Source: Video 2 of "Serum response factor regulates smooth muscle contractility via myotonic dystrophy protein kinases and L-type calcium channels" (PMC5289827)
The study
The authors delete the transcription factor SRF in smooth muscle cells of mice (tamoxifen-inducible, smooth-muscle-specific Srf knockout) and test what this does to gene expression, calcium signals and contraction in the gut.

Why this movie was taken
It is the knockout recording; S1 Video is the wild-type counterpart. Jejunum was taken 15-18 days after tamoxifen, pinned flat serosa-side up and loaded with Fluo-4 (greyscale, brighter when intracellular calcium rises). Labels mark a region on a myenteric interstitial cell of Cajal (ICC MY, orange), a region on longitudinal muscle (green) and tissue movement (cyan, with a drawn path). The yellow box below is empty in the first frame and holds traces in matching colours in the last; the paper reports calcium as average intensity in rectangular regions, after movement tracking. The printed counter runs from 0.200 to 74.600 (no unit shown, probably seconds; about 0.3 per frame). No scale bar.

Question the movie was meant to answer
When Srf is deleted in smooth muscle, what calcium activity occurs in ICC-MY and longitudinal muscle, and how are the two related in time?

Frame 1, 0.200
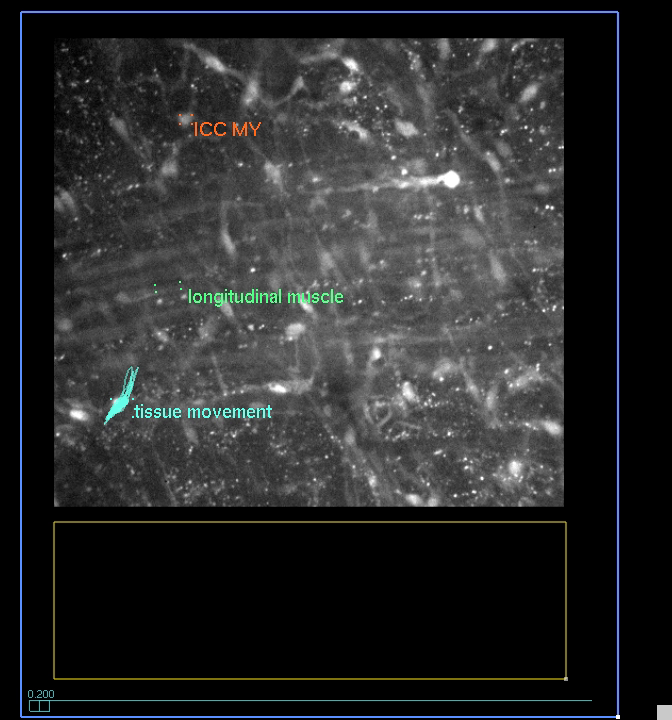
The jejunal muscle wall couples a pacemaker to a contractile sheet. Myenteric ICC lie between the longitudinal and circular muscle layers. In normal gut, their rhythmic calcium release opens chloride channels (ANO1), generating slow waves that spread electrically into muscle, open L-type calcium channels and trigger contraction. SRF drives many smooth muscle contractile genes, so deleting it there tests whether muscle still follows a pacemaker that was not itself targeted, though ICC could change secondarily.

Here the longitudinal muscle forms faint parallel bands across the field, with no bright calcium front visible along them. Spindle-shaped and branched cells with thin processes, some of them probably ICC-MY, stand out above the muscle, and the marked ICC is only modestly bright. Because Fluo-4 brightness also depends on dye loading, one frame cannot show whether any cell is resting or firing. One cell lying along the muscle axis has an intensely bright, rounded end; it is probably a calcium-overloaded, perhaps damaged, muscle cell, although a heavily loaded neuron or other cell is possible.

The movement path, apparently drawn from the whole recording, indicates that this wall still moves. It runs steeply oblique to the longitudinal fibres, so circular muscle or passive pulling may contribute. Timing between ICC and muscle remains unknown.

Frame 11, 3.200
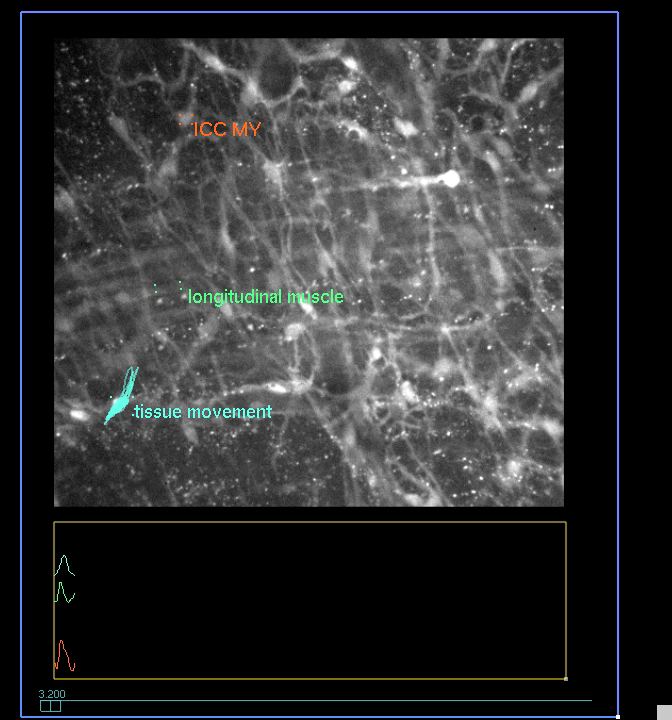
The ICC-MY network fires calcium, falls quiet and begins another firing, so the pacemaker still cycles while the muscle lacks SRF. Thin processes linking the cell bodies light up by clock 0.8, fade by 2.3 and return at 3.2, about 2.4 counter units apart. Fine puncta stay sharp while the network is dark, so focus alone does not explain its loss. The first frame therefore caught the network between firings.

Processes near the marked ICC and near the bright-ended cell light within the same 0.3-unit sample, so any wave crosses this field too fast to show a direction. The marked ICC body rises slightly later than the network around it. The bright-ended cell is saturated, so whether it cycles cannot be seen.

The marked longitudinal muscle brightens almost with the ICC, but near it the muscle bands gain little more than the darker gaps between them. Most of that rise could be out-of-focus network light, so slow-wave coupling into muscle is not yet shown. The wall does move, peaking about 0.5 after the calcium peak and running obliquely to the fibres, so something contracts.

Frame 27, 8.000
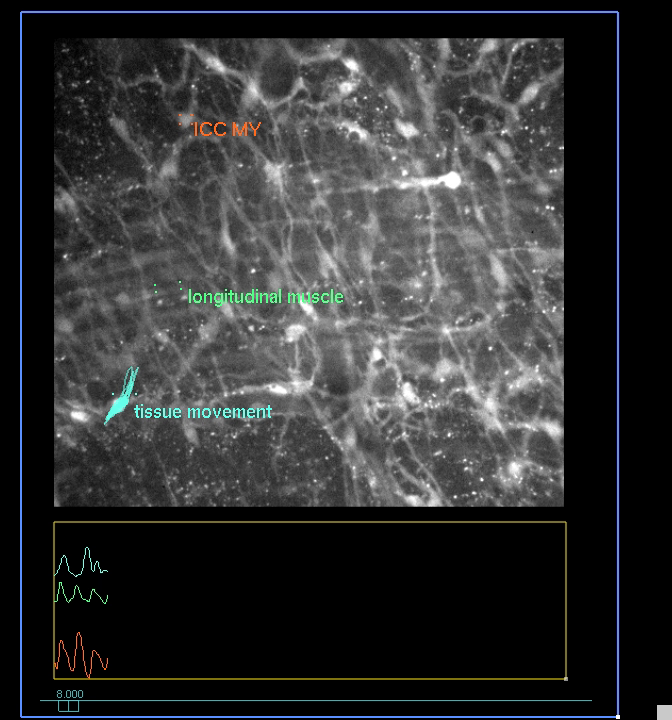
The ICC-MY pacemaker keeps a steady beat here, while the wall is displaced in opposite directions after successive beats. The network is dark by clock 4.7, lit at 5.6, dark again at 7.1 and lit at 8.0, holding the interval near 2.4. Each firing lights the field together, with no resolvable direction of spread.

The marked longitudinal muscle again brightens once per ICC cycle, but neighbouring bands and gaps still brighten almost equally near it, so this one-to-one match is weak evidence for slow-wave coupling. One fibre below the bright-ended cell flashes at 6.5, nearly a unit after the network lights, hinting that single muscle cells fire on their own timing.

The second movement is larger and later than the first, peaking near 5, over 1 unit after calcium, and runs mostly across the longitudinal fibres. The third is small, about 0.5 after calcium, and goes the opposite, oblique way, as the first did. Circular muscle or neighbouring wall probably produces the late one. The network softens around 5.6 to 6.5 as the wall moves, so the weaker third ICC transient may be partly a focus effect.

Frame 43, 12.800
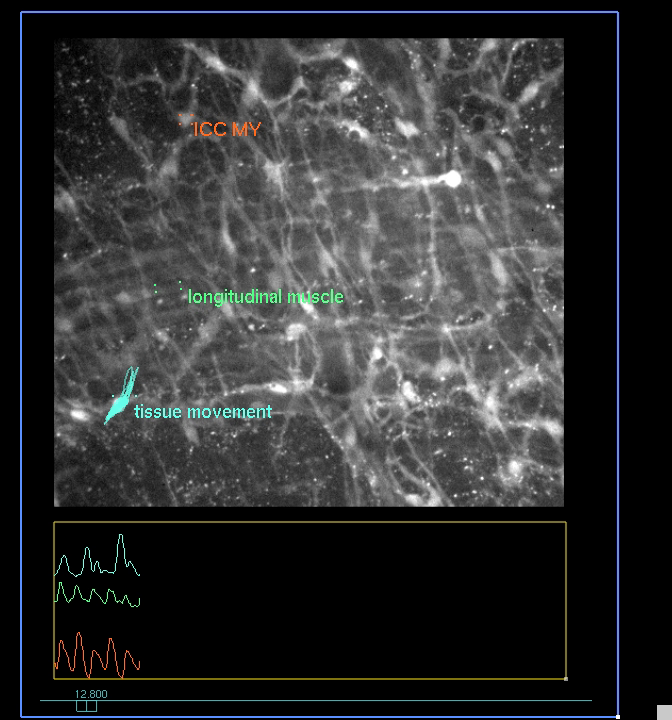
The ICC-MY pacemaker holds its beat, and the wall repeats its two opposite movements. The network fades after 8.0, is dark at 9.5, lit across the field at 10.4, dark at 11.9 and lit at 12.8, again about 2.4 apart. The marked ICC peaks near 8.5 and 11.

The marked muscle region still brightens once per cycle, no more than nearby gaps do. The fibre below the bright-ended cell behaves differently: it flashes near 8.3, 10.1 and 12.2, only about 2 units apart, so it drifts against the pacemaker and the 10.1 flash falls while the network is dark. That independence favours spontaneous firing in single muscle cells over slow-wave drive.

The largest movement so far peaks near 10, about 1.6 after calcium, mostly across the longitudinal fibres. A much smaller one near 11.3 swings the opposite way soon after the next transient. Large, late movements have now followed the second and fourth cycles and probably involve circular muscle or neighbouring wall. The network softens around 10.4 to 11, so the weaker fifth ICC transient may be partly artefactual.

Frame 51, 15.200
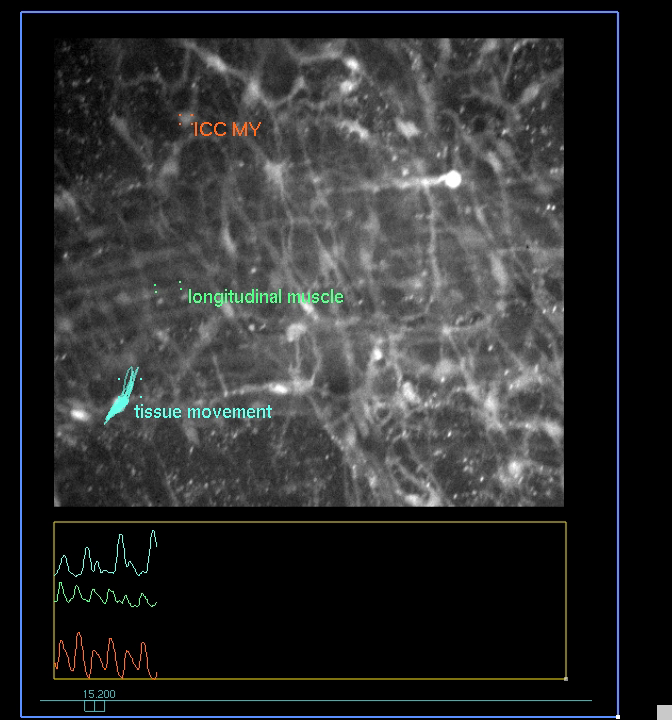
The ICC-MY pacemaker completes another cycle, and the wall again makes its large movement on every second beat. The network stays lit until about 13.1, is dark from 14.0 to 14.9 and relights at 15.2 on both sides of the field together. The marked ICC body lags slightly, as before.

The marked muscle and marked ICC peak together near 13, but movement peaks near 14.7, about 1.5 later, in the same direction across the longitudinal fibres as after cycles two and four. Large, late movements now come about 4.8 apart, and the marked muscle's calcium does not scale with them, so a slower contributor, probably circular muscle or neighbouring wall, may respond fully only to alternate slow waves.

At 14.3 a single fibre below the bright-ended cell flashes for one or two samples while the network is dark and its neighbours hardly change. This is probably that muscle cell firing out of step with the pacemaker; a focus shift should have altered its neighbours too.

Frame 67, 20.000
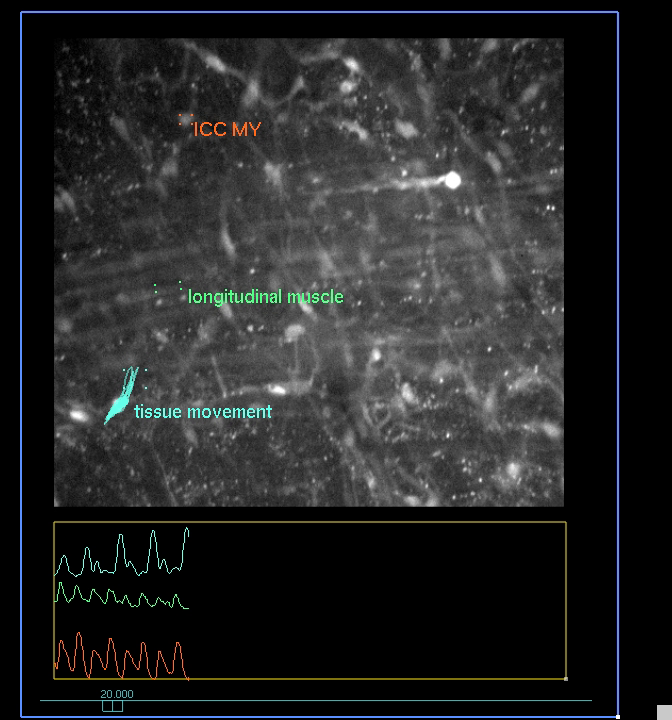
The ICC-MY pacemaker fires twice more without a missed beat, and the wall again makes a large movement only after the second firing. The network fades by 16.7, brightens again around 17.6 and is dark by 19.1; it is still dark at 20.0, with the marked ICC at its minimum. The two firings are about 2.6 apart, slightly longer than before.

A small movement near 16.3 follows the first firing by about 0.6, going obliquely to the fibres. The second is followed about 1.5 later by the largest movement so far, in the opposite sense and mostly across the fibres. Small oblique movements have now followed every odd beat, and large crosswise ones every even beat.

The marked ICC and muscle transients are weaker on odd beats, but the network as a whole brightens almost equally each time and blurs most on the odd ones, so movement through focus explains that alternation better than alternating calcium release. The fibre below the bright-ended cell flashes strongly near 18.2, about half a unit after the network lights, then not in step with the previous beat. Muscle bands stand out at 20.0 mainly because the network glow is lost.

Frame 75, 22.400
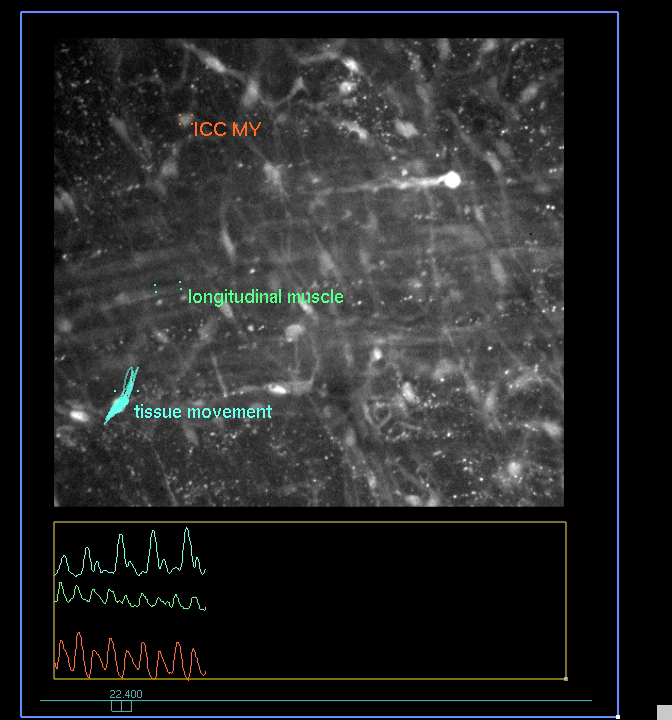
The ICC-MY pacemaker completes a ninth beat, and the wall answers with the small oblique movement that has followed each odd beat. The network goes from dark at 20.0 to lit throughout at 20.3 and fades over roughly 1 unit. The marked ICC peaks near 20.7, slightly after the network. The fast rise and slower fall fit rapid recruitment of calcium release followed by slower clearance.

Movement first falls back from the previous large excursion, then swings the opposite way near 21.3, about 0.6 after the calcium peak. The drawn movement trace records only distance, so it hides this reversal. Two processes, not one contraction of varying strength, therefore seem to move the wall.

The marked muscle region rises with the ICC as before. Single fibres keep other times: one below the bright-ended cell flashes at 20.3, about 2 after its last flash, and one between the marked ICC and marked muscle flashes near 21.2.

The marked ICC transient is again weaker, but puncta blur around 20.9, so focus probably contributes. Puncta are sharp by 22.1 while the network is dark, confirming a real quiet phase.

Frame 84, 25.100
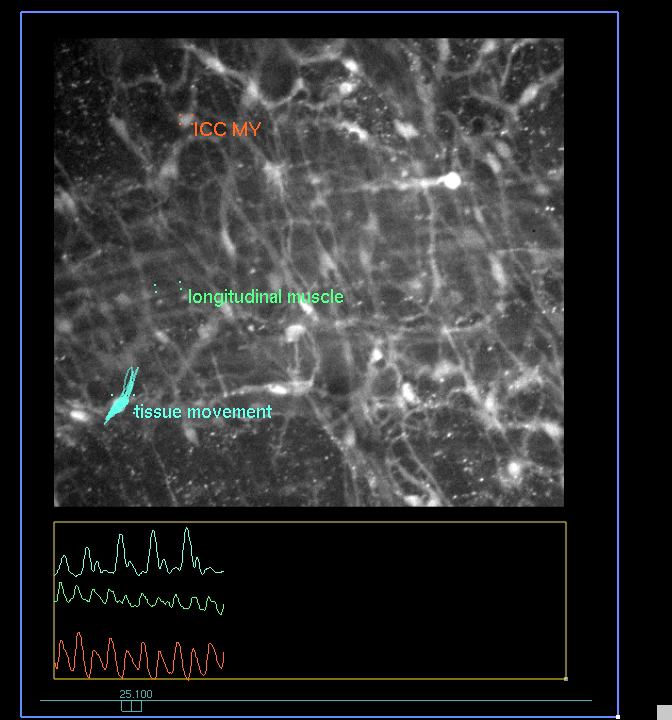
The ICC-MY pacemaker fires its tenth beat on time, but the large crosswise movement that followed beats two, four, six and eight does not come. The network relights by 23.0, fades through 24.2 and stays dark at 24.8. The marked ICC peaks near 23.5 and the marked muscle near 23, both about as strongly as on earlier even beats, while the wall hardly leaves its resting position. The pacemaker therefore did not fail; whatever made the large movements, probably circular muscle or neighbouring wall, did not respond this time, a failure not necessarily due to SRF loss.

Muscle bands stand out again at 24.2 and 24.8. Part of this is lost network glow, but single fibres also flash while the network is dark: one below the bright-ended cell near 24.2 and one between the marked ICC and marked muscle near 24.5. The wall is almost still, so movement through focus does not explain these flashes; out-of-step firing of single muscle cells does.

By 25.1 the network is lit across the field within 0.3, starting the eleventh beat.

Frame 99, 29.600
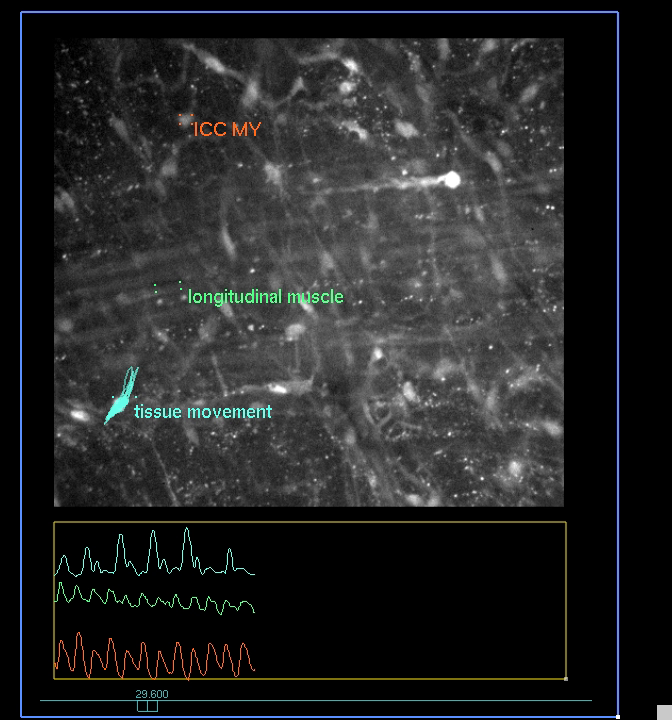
The ICC-MY pacemaker fires beats eleven and twelve on schedule, peaking near clock 25.5 and 27.9 in the marked ICC, and the wall again moves only after the odd one. The network fades by 26.6, is dark at 26.9, lit at 27.5, fading by 28.1 and dark again by 29.6.

Movement peaks near 26, about 0.5 after the eleventh calcium peak. It is not the late movement shifted to another beat: it takes the oblique direction of the small movements after beats one to nine, now roughly twice the size of those after beats three to nine. The twelfth beat moves the wall hardly at all, so the crosswise movement is still missing. The process behind the odd-beat movement may be freed when the opposing large contraction stops, though this is a guess.

The marked muscle region brightens once with each firing, scarcely more than nearby gaps. A fibre below the bright-ended cell flashes strongly at 28.7, with the network nearly dark, while others flash at 28.1 and 28.4, so fibres do not fire together. The eleventh ICC transient is not weak although puncta blur at 26.0, after its peak.

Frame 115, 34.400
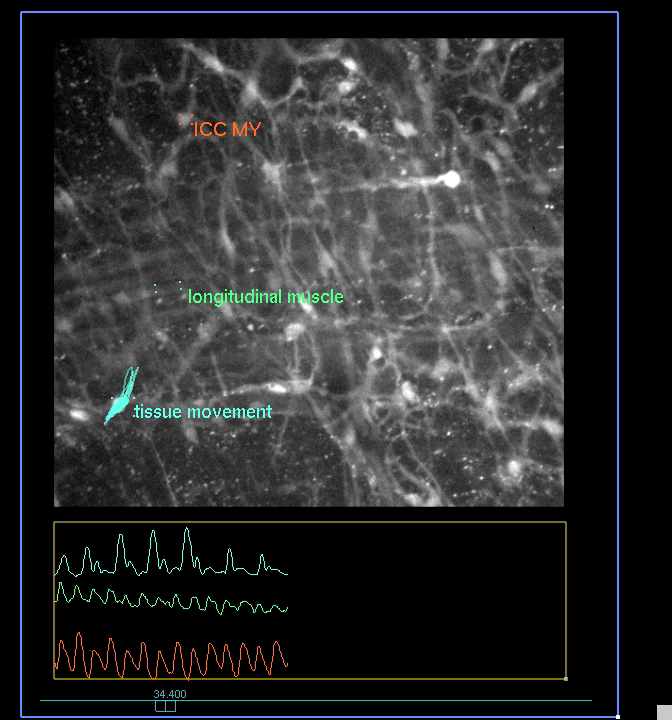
The ICC-MY pacemaker fires beats thirteen and fourteen on schedule and starts a fifteenth, and the wall keeps making its oblique movement on the odd beat alone. The marked ICC peaks near clock 30.3 and 32.8. The network lights across the field at 32.0 and 34.4, slightly before the marked ICC body.

Movement peaks near 30.6, about 0.5 after the thirteenth calcium peak, in the same direction as after beat eleven and slightly smaller; the fourteenth draws almost none. Oblique movements have now followed every odd beat, about 4.7 to 4.8 apart, so the missing large movement after beat ten did not reset them. A layer that recovers over two cycles, or a driver working at half the pacemaker rate, could explain this.

The marked muscle region brightens once per beat on a baseline that sinks with the whole field, so bleaching is the likeliest cause. A fibre between the marked ICC and marked muscle flashes brightly at 31.7, while the network is dark and the wall nearly still. That is muscle calcium out of step with the pacemaker.

The thirteenth ICC transient is slightly weak, and puncta blur at 30.5 as the wall moves.

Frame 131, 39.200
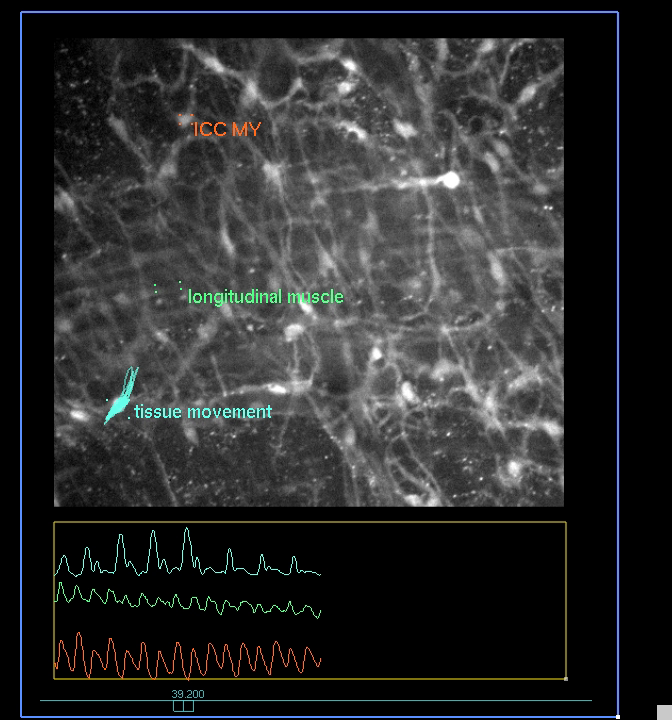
The ICC-MY pacemaker completes beats fifteen and sixteen and begins a seventeenth, and the wall again moves appreciably only on the odd beat. The network relights at clock 36.8 and 39.2, keeping an interval near 2.4. It lights everywhere together, slightly before the marked ICC body rises.

Movement follows the fifteenth calcium peak by about 0.5, near 35.4, in the oblique direction seen after earlier odd beats; the sixteenth draws only a slight hump. This persistent odd-beat response supports a contributor that follows alternate slow waves, or its own slower rhythm.

The marked muscle region again brightens once per beat, about as much as gaps between bands, so its size says little about muscle output. Two fibres flash near 37.1 and 37.7, neither together nor with the network's onset, continuing the uncoordinated muscle firing.

The marked ICC's fifteenth transient is weaker than its fourteenth, while network brightening falls only slightly. Blur at 35.3, as the wall moves, could trim it. The sixteenth stays below the fourteenth despite little movement, so real variation in that cell or slow focus drift may contribute too.

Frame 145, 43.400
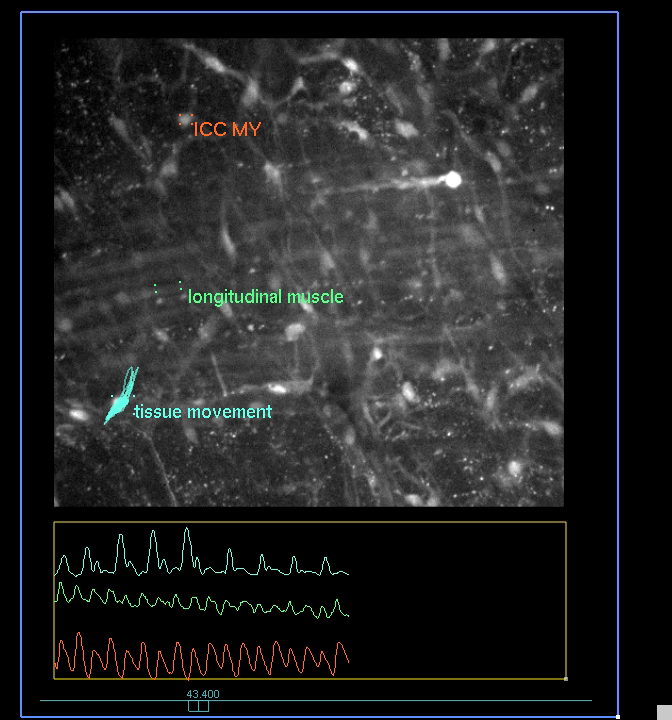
The ICC-MY pacemaker fires beats seventeen and eighteen on schedule, and again only the odd beat moves the wall. The marked ICC peaks near clock 39.5 and 41.9, and movement rises only once, near 40, in the usual oblique odd-beat direction. The network is dark at 40.7, lit by 41.3 and dark again by 43.4, so the quiet phase persists.

The marked muscle trace gives its largest recent transient on the eighteenth beat, peaking near 41.6, about 0.3 before the marked ICC. Fibre bands near it stand out at 41.9 and gain slightly more than their gaps, so some muscle firing may add to the shared network light here. The apparent muscle lead need not mean that muscle starts the beat, because the marked ICC body itself trails the network.

This rise is followed by almost no movement, so calcium in the marked region does not predict wall movement. The contributor is probably circular muscle or neighbouring wall. Weakened coupling of calcium to force after SRF loss is possible, but would not alone explain the alternation. The weaker seventeenth ICC transient coincides with blur at 39.8, so focus may trim it.

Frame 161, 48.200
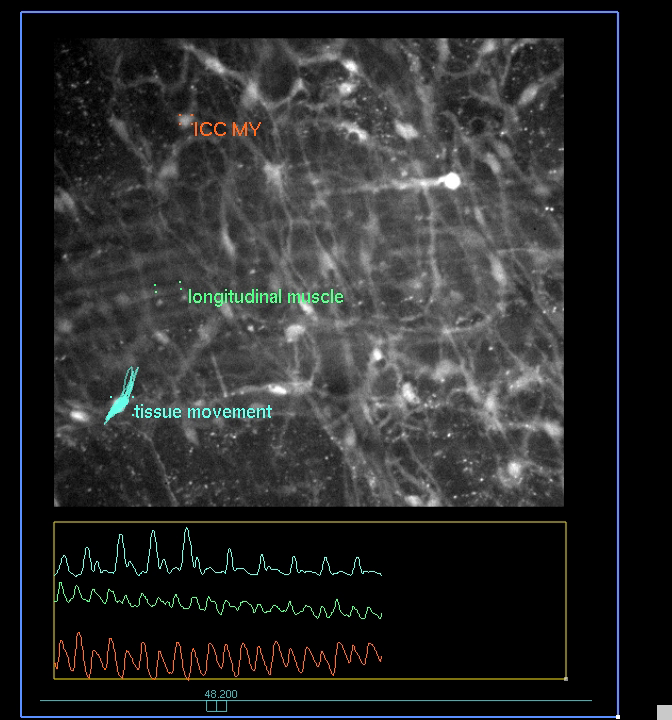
The ICC-MY pacemaker fires beats nineteen and twenty on schedule and begins a twenty-first, and again only the odd beat moves the wall. The network fades after 44.3, is dark at 45.8, relights at 46.1 and is fading by 46.7. By 48.2 it is sharply lit across the field, slightly ahead of the marked ICC body.

The marked muscle region brightens once per beat, near 44.1 and 46.3, by similar amounts. Movement peaks only after the first, near 44.6, about 4.7 after the previous one and in the same oblique direction. This again favours a contributor outside the marked muscle that responds on alternate beats.

A fibre between the marked ICC and marked muscle flashes near 44.0 and 48.2, close to the network's firing, but skips the beat between. Single fibres thus join some pacemaker beats and miss others.

The weak nineteenth ICC transient coincides with blurred puncta at 44.3, so focus may trim it. At 48.2 the network lights while the wall is still, so displacement is not producing this glow, and local stretch is unlikely to be triggering this beat.

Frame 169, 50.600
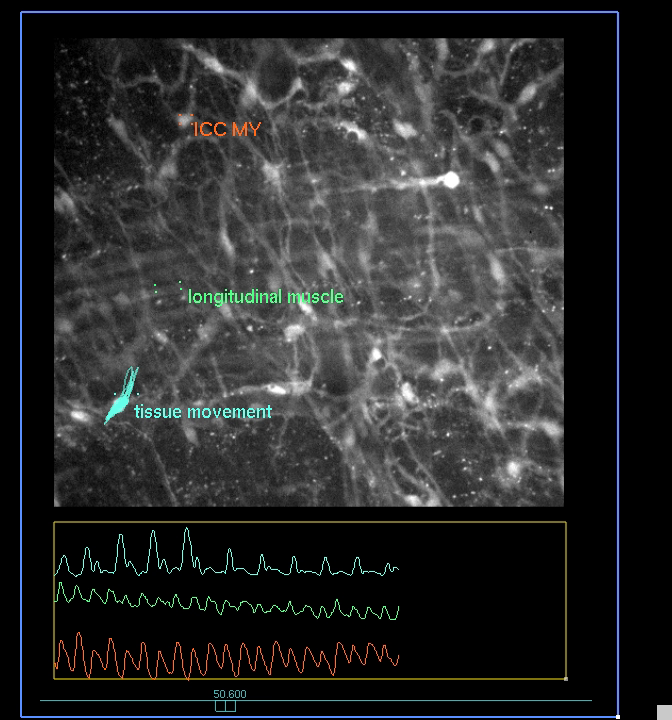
The ICC-MY pacemaker completes its twenty-first beat and starts a twenty-second on schedule, but the wall's oblique odd-beat movement is now about half its previous size. The network fades through 49.4, stays dark at 49.7 and 50.3 with sharp puncta, then relights across the field by 50.6, 2.4 after the last firing.

The marked muscle region gives its usual small rise, peaking with the marked ICC near 48.6, and the wall moves about 0.4 later. The second low hump in the distance trace near 50 is the tissue swinging back slightly past rest in the opposite direction, so it does not show a second contraction.

The network brightens only slightly less than on recent beats while movement halves, so the weaker pull points to the contracting layer, or to how it is recruited, rather than to a failing pacemaker. Nothing here shows which layer that is.

The marked ICC transient is also weaker, though puncta blur at 49.1, so focus may trim it.

